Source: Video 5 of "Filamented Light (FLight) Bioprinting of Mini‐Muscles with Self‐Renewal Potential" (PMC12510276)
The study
The authors print small muscle tissues from mouse Pax7-nGFP primary myoblasts in hydrogels made of aligned microfilaments (filamented light, FLight, printing). They compare an unmodified collagen-fibrinogen gel with a modified gelatin gel (GelNB-GelSH), and injure the tissues with cardiotoxin (CTX), a toxin that damages muscle fibres.

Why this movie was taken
It is part of the injury test, for the gelatin gel. Tissues were cultured for about 21 days (7 days growth, 14 days differentiation medium), given 2 µM CTX for 2 h, rinsed and returned to fresh growth medium. Four transmitted-light panels without a fluorescent marker: Pre-CTX (top left), Post-CTX 2 h (top right), 2 d (bottom left), 7 d (bottom right). Panels play side by side but are separate recordings; fibre direction differs between them. No clock or scale bar is printed, and frame interval and playback speed are not given. Gel identity rests on the file caption; a companion movie shows collagen-fibrinogen tissues before and after CTX.

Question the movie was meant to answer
Does the tissue move without external stimulation in each panel, and if so, where, how much and how regularly?

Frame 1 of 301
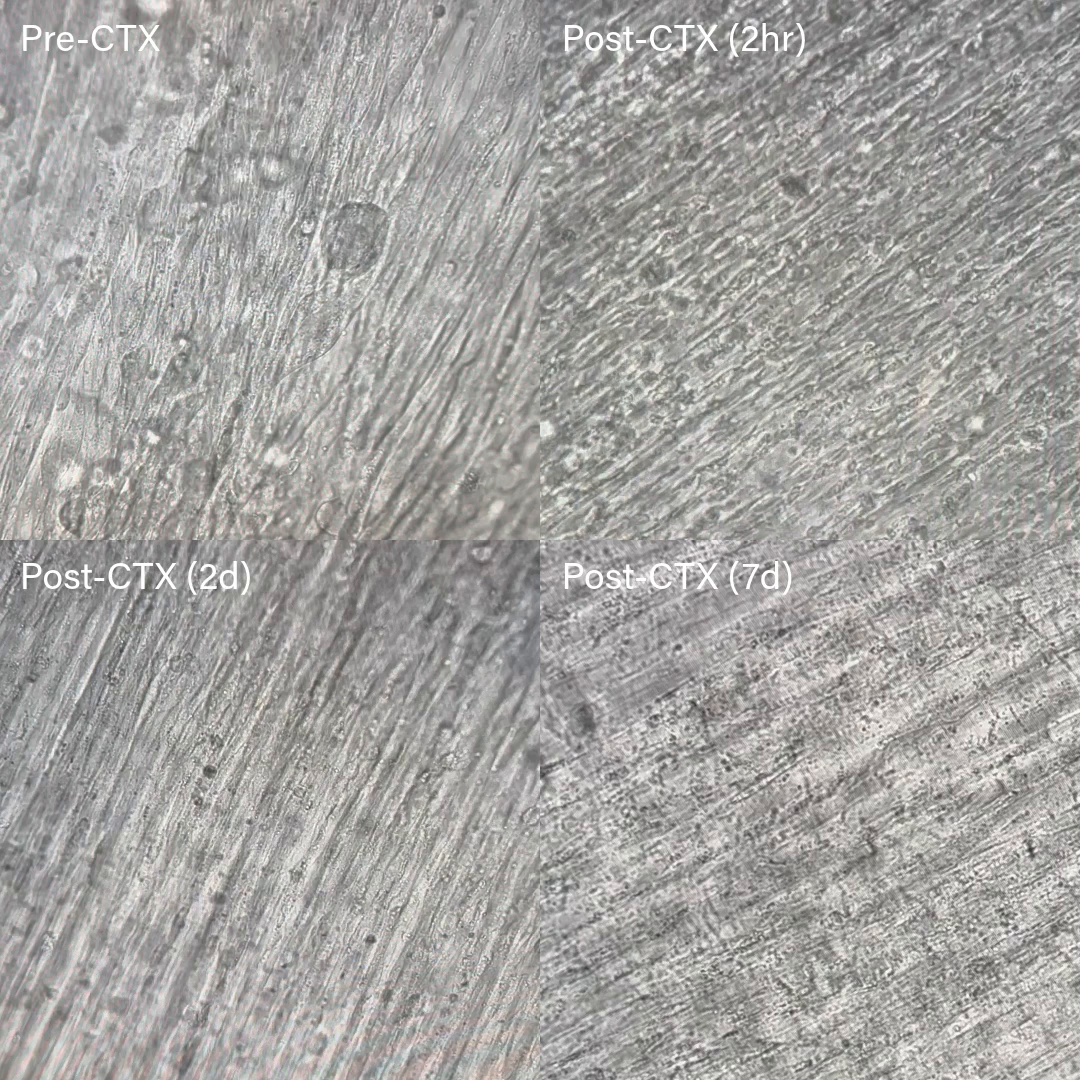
Mouse primary myoblasts in this printed gelatin gel should by now have fused into multinucleated myotubes, guided by the gel's aligned microfilaments. In cultured myotubes generally, spontaneous depolarisation releases calcium from the sarcoplasmic reticulum and myosin pulls on actin, so twitching without stimulation reports that membrane, calcium handling and sarcomeres work together. Cardiotoxin attacks this chain at its start: it disrupts the sarcolemma, letting calcium flood in, which drives hypercontraction and degeneration. In living muscle, many Pax7-positive stem cells survive and rebuild fibres. The movie asks whether twitching is present before injury, lost after it, and regained.

Before toxin, the tissue holds long, closely packed parallel strands, with rounded bodies among them that may be detached cells or debris. Two hours after, the tissue keeps its overall alignment but looks coarse and broken into short, granular, refractile segments, consistent with acute fibre damage. At 2 days longer continuous strands are visible, and at 7 days strands run among many dark granules, perhaps residual debris. Without a marker, refractive contrast cannot separate myotubes from gel filaments, or surviving from regenerated fibres, and these are separate recordings, possibly of different regions. One still frame cannot show which tissues contract.

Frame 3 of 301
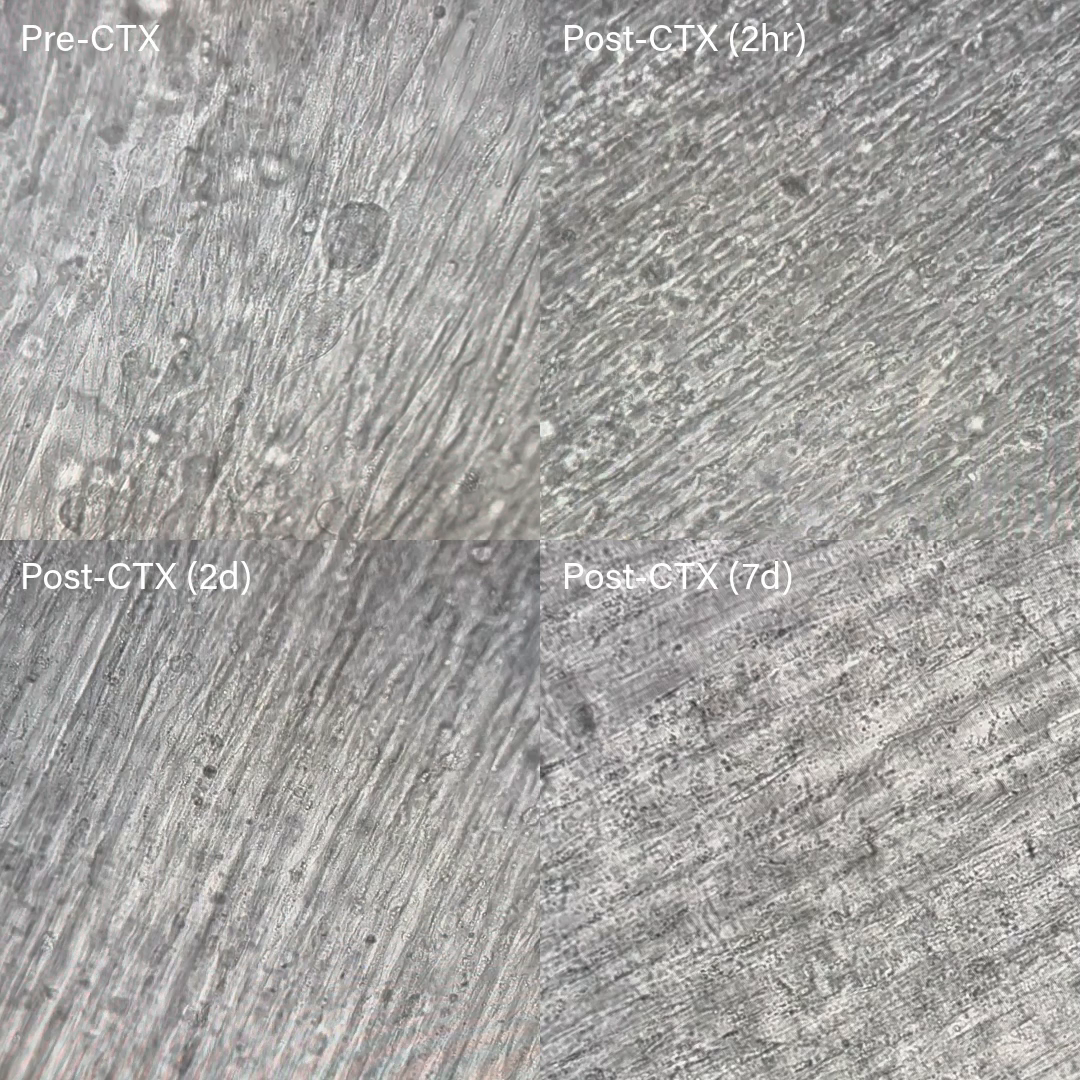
Before toxin, the tissue twitches within these three frames. A bundle of strands leading toward the large rounded body is drawn along its own axis, toward the body, by about 5% of the body's width. Strands outside this bundle move less, so this is a pull along the fibre direction and not a shift of the whole field. Unstimulated shortening of this kind is what myotubes produce when spontaneous depolarisation releases calcium and sarcomeres shorten, although neither voltage nor calcium is reported here. The bundle is still shortened at the end, so relaxation has not yet been seen.

The three toxin-treated tissues do not move. That fits the membrane damage expected at 2 hours, but so short a sample could also fall within a pause between twitches, so it does not yet show lost function at 2 hours or failed recovery at 2 and 7 days. Without a known frame interval, the speed of the twitch cannot be stated.

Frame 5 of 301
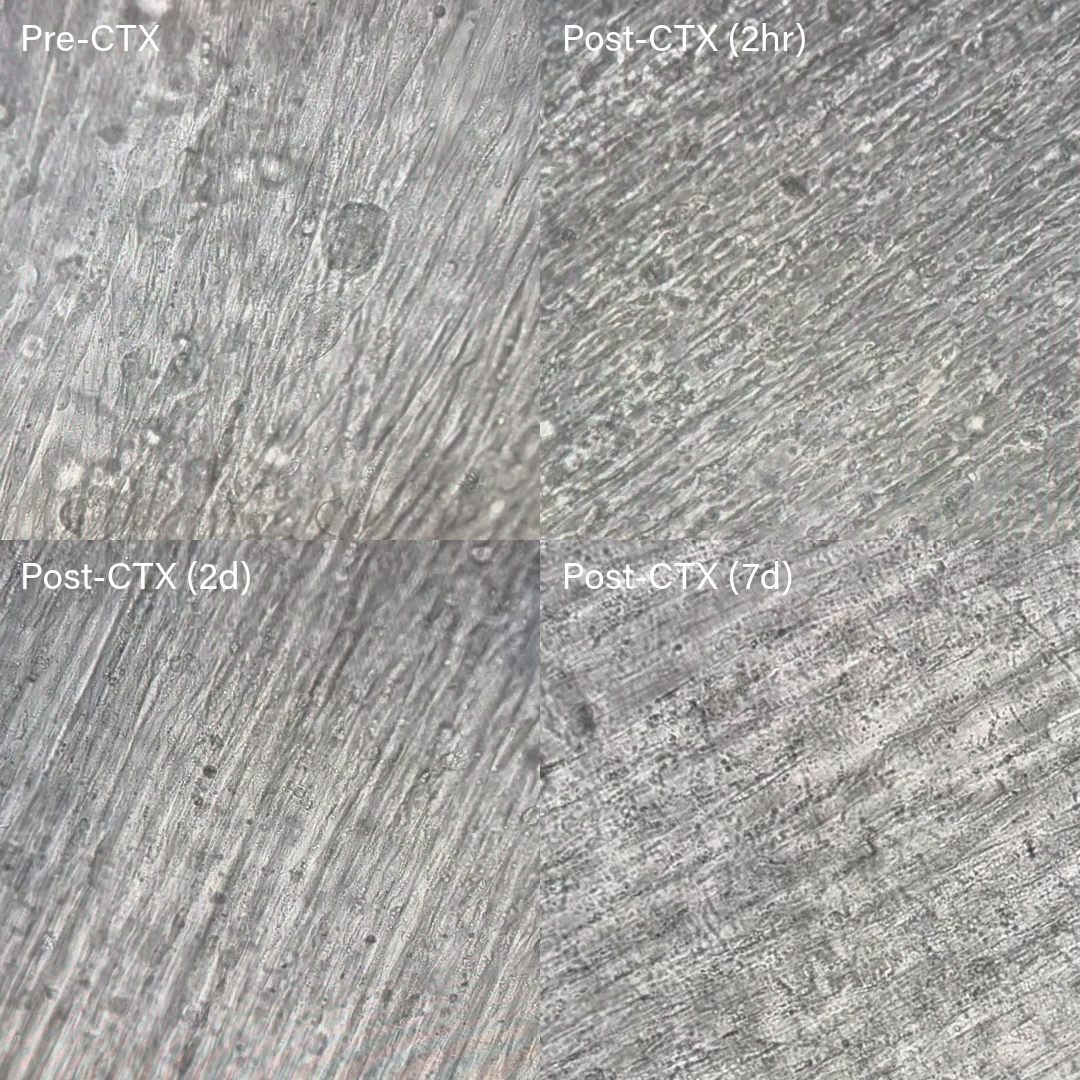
Before toxin, the contracted bundle relaxes. Its strands slide back along the fibre axis almost to where they began, completing one twitch, and the large rounded body, which had been nudged slightly aside, settles back with them. The recoil takes longer than the pull, as expected if calcium is pumped back into the sarcoplasmic reticulum while the stretched gel and neighbouring fibres restore the resting length. A reversible stroke along one bundle, with much less movement in the strands farther away, is hard to explain by drift or a focus change.

The toxin-treated tissues do not move at 2 hours, 2 days or 7 days; their strands and granules keep their places. The uninjured tissue now gives a working reference, but over so few frames the injured tissues could still be resting between infrequent twitches.

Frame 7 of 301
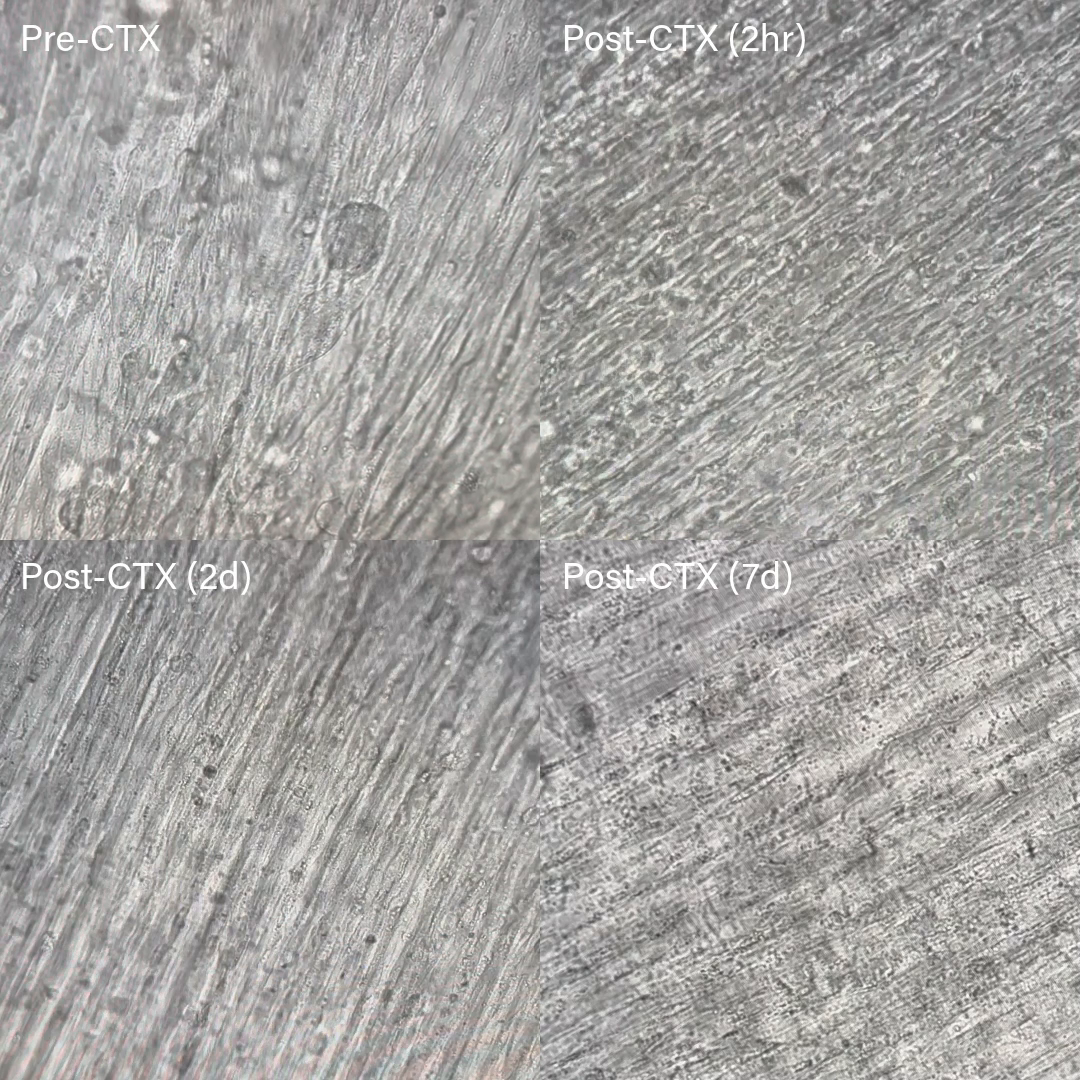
Before toxin, a second group of myotubes begins to contract while the first bundle is at rest. It lies in series with the first, on the other side of the place where the two meet beside the large rounded body. The fine texture there smears by the end of the interval because the strands have started to move quickly toward that meeting place; the body and the neighbouring strands stay sharp, so this is local motion and not a loss of focus. That one bundle fires while the other rests suggests that the two are triggered separately, as expected for skeletal myotubes without a nerve or a shared pacemaker.

The tissues at 2 hours, 2 days and 7 days after toxin remain still, with strands and granules in place. Measured against two active groups in the uninjured muscle, they are quieter, but the sample is still too short to call them inactive.

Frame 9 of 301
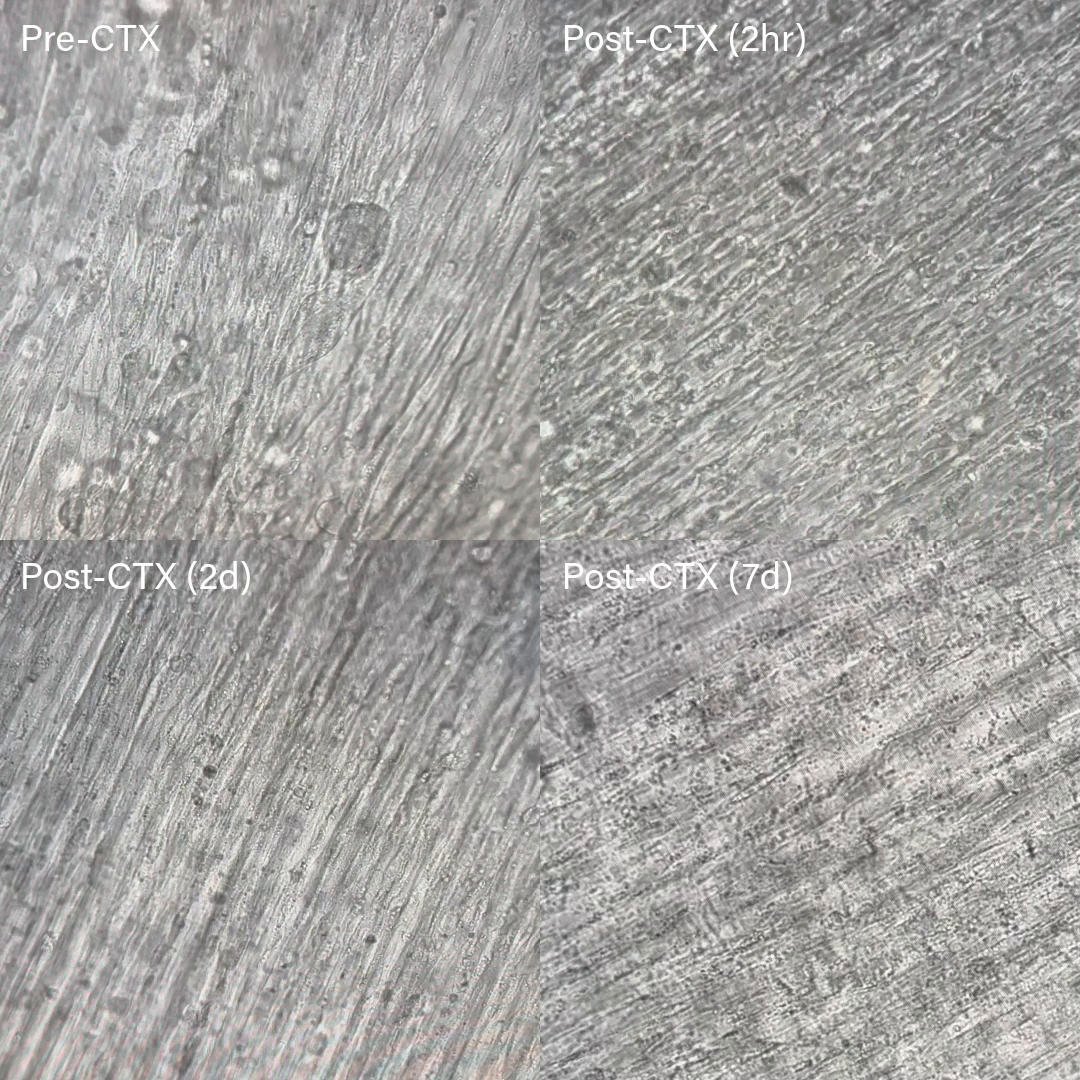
Before toxin, the second bundle reaches the height of its contraction. Its strands have been drawn toward the meeting place by about 6 to 7% of the large rounded body's width, and they are sharp again because they slow near the end of the stroke. The first bundle is beginning its next pull from the opposite side, so the two groups now pull toward each other. The body between and beside them is pushed sideways, across the fibre direction. It behaves as a passive inclusion, perhaps displaced because shortening muscle thickens.

The tissues at 2 hours, 2 days and 7 days after toxin show no contraction. The uninjured muscle has now twitched in two separate places, so the lack of movement after toxin fits lost activity, although longer observation is needed to exclude a pause.

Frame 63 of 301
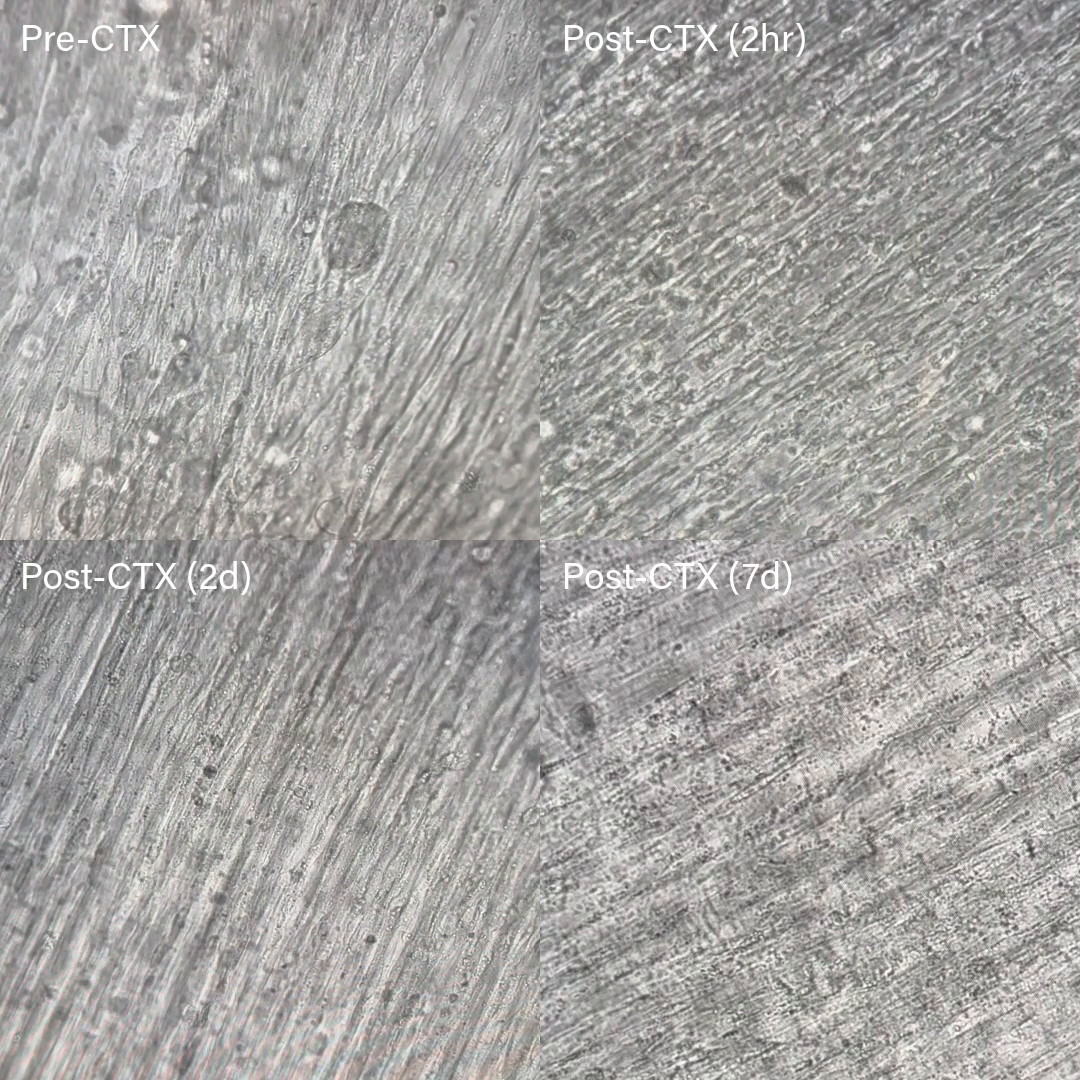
Before toxin, the tissue beats throughout this interval. The first bundle twitches seven times at nearly even spacing of about eight frames, and the second, opposite bundle contracts three times, about every 18 frames. The two rhythms are not locked: their strokes fall at different offsets and coincide near frame 43, when the large rounded body is pushed aside most, by about 6% of its width. This suggests two separately paced groups of myotubes coupled mechanically through the gel. Each stroke relaxes fully, which is why the resting architecture looks unchanged at the end.

At 7 days after toxin, a single band of strands twitches once, near frame 28. Its two halves slide toward each other along the fibre axis and return, while the tissue on either side stays still. Contractile myotubes are therefore present at 7 days, in one narrow strip. The tissues at 2 hours and 2 days show no such stroke, only slow, uniform drift.

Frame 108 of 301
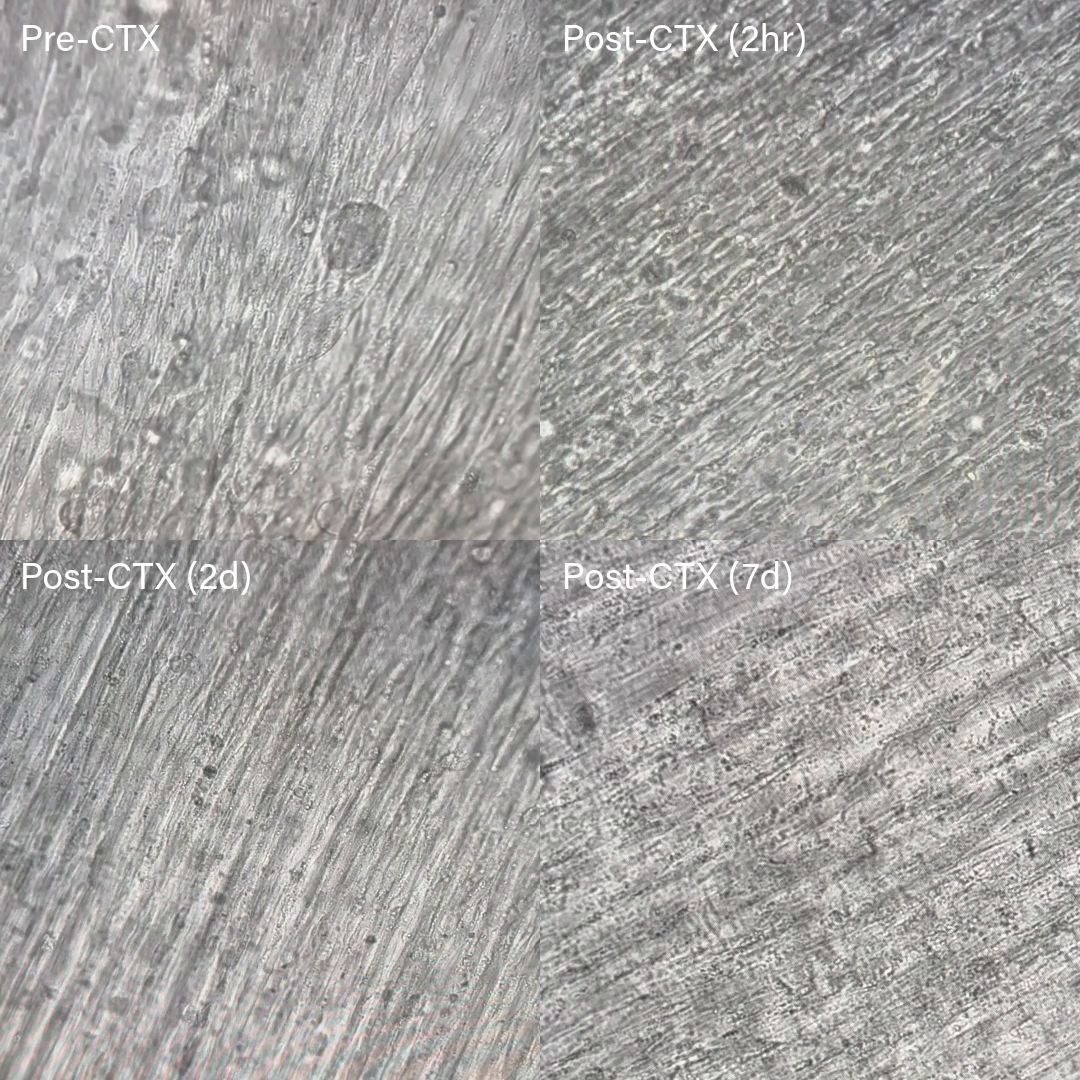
Before toxin, the first bundle keeps its regular rhythm, with six more twitches about eight frames apart, and has just relaxed from the last. The second bundle contracts twice, near frames 78 and 98. At frame 98 the two fire together and give the large rounded body another of its largest sideways pushes, again relaxing without contracture or detachment. Movement is largest when both pull at once, so their forces add in the shared gel.

At 7 days, the same band of strands twitches again near frame 75, with its halves converging on the same midpoint. The repeat, in the same place and with the same size, marks a stable contractile unit, probably one or a few myotubes spanning the field. Its shortening is just under 1%, against up to about 2.5% between the two uninjured bundles. The rest of that tissue, and the whole of the 2-hour and 2-day tissues, show no contraction; fibres there may be missing, immature, inexcitable or simply resting.

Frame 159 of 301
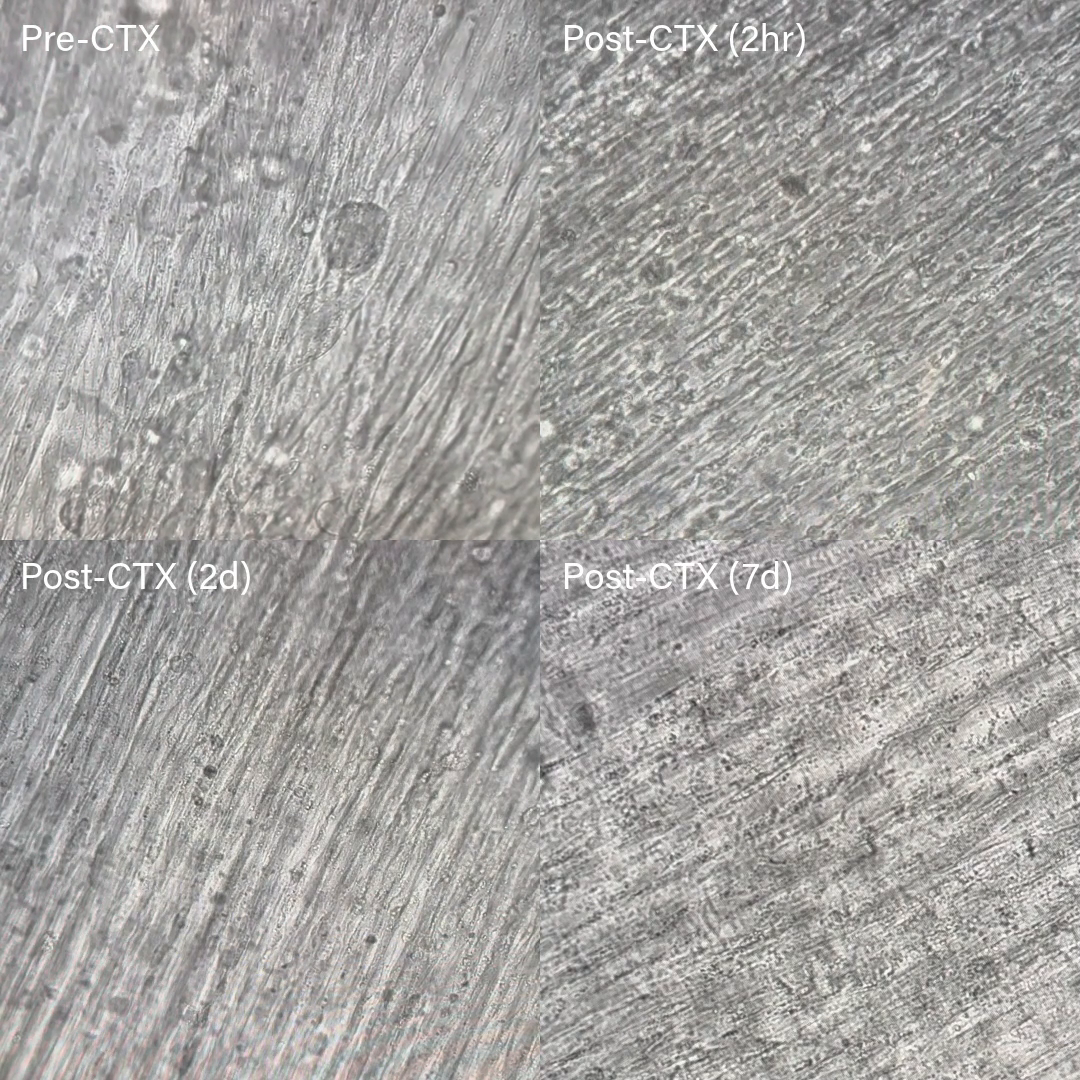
Before toxin, the first bundle twitches six more times at its steady pace, and the second contracts three times, near frames 115, 132 and 150, still about every 17 to 18 frames. The strokes of the second bundle fall now with, now between, those of the first, so separate triggering remains the better explanation than one wave crossing the field. The tissue happens to be between twitches at the end, so it looks the same as at the previous frame although it has worked throughout.

At 7 days, the band of strands contracts a third time, near frame 145. It shortens within one or two frames and relaxes over the next few, as a twitch does, and about 70 frames have passed since its last one. Excitation, calcium release and sarcomere shortening probably all work in this strip, at a much lower rate per frame than before toxin. At 2 hours and 2 days there is still no local stroke.

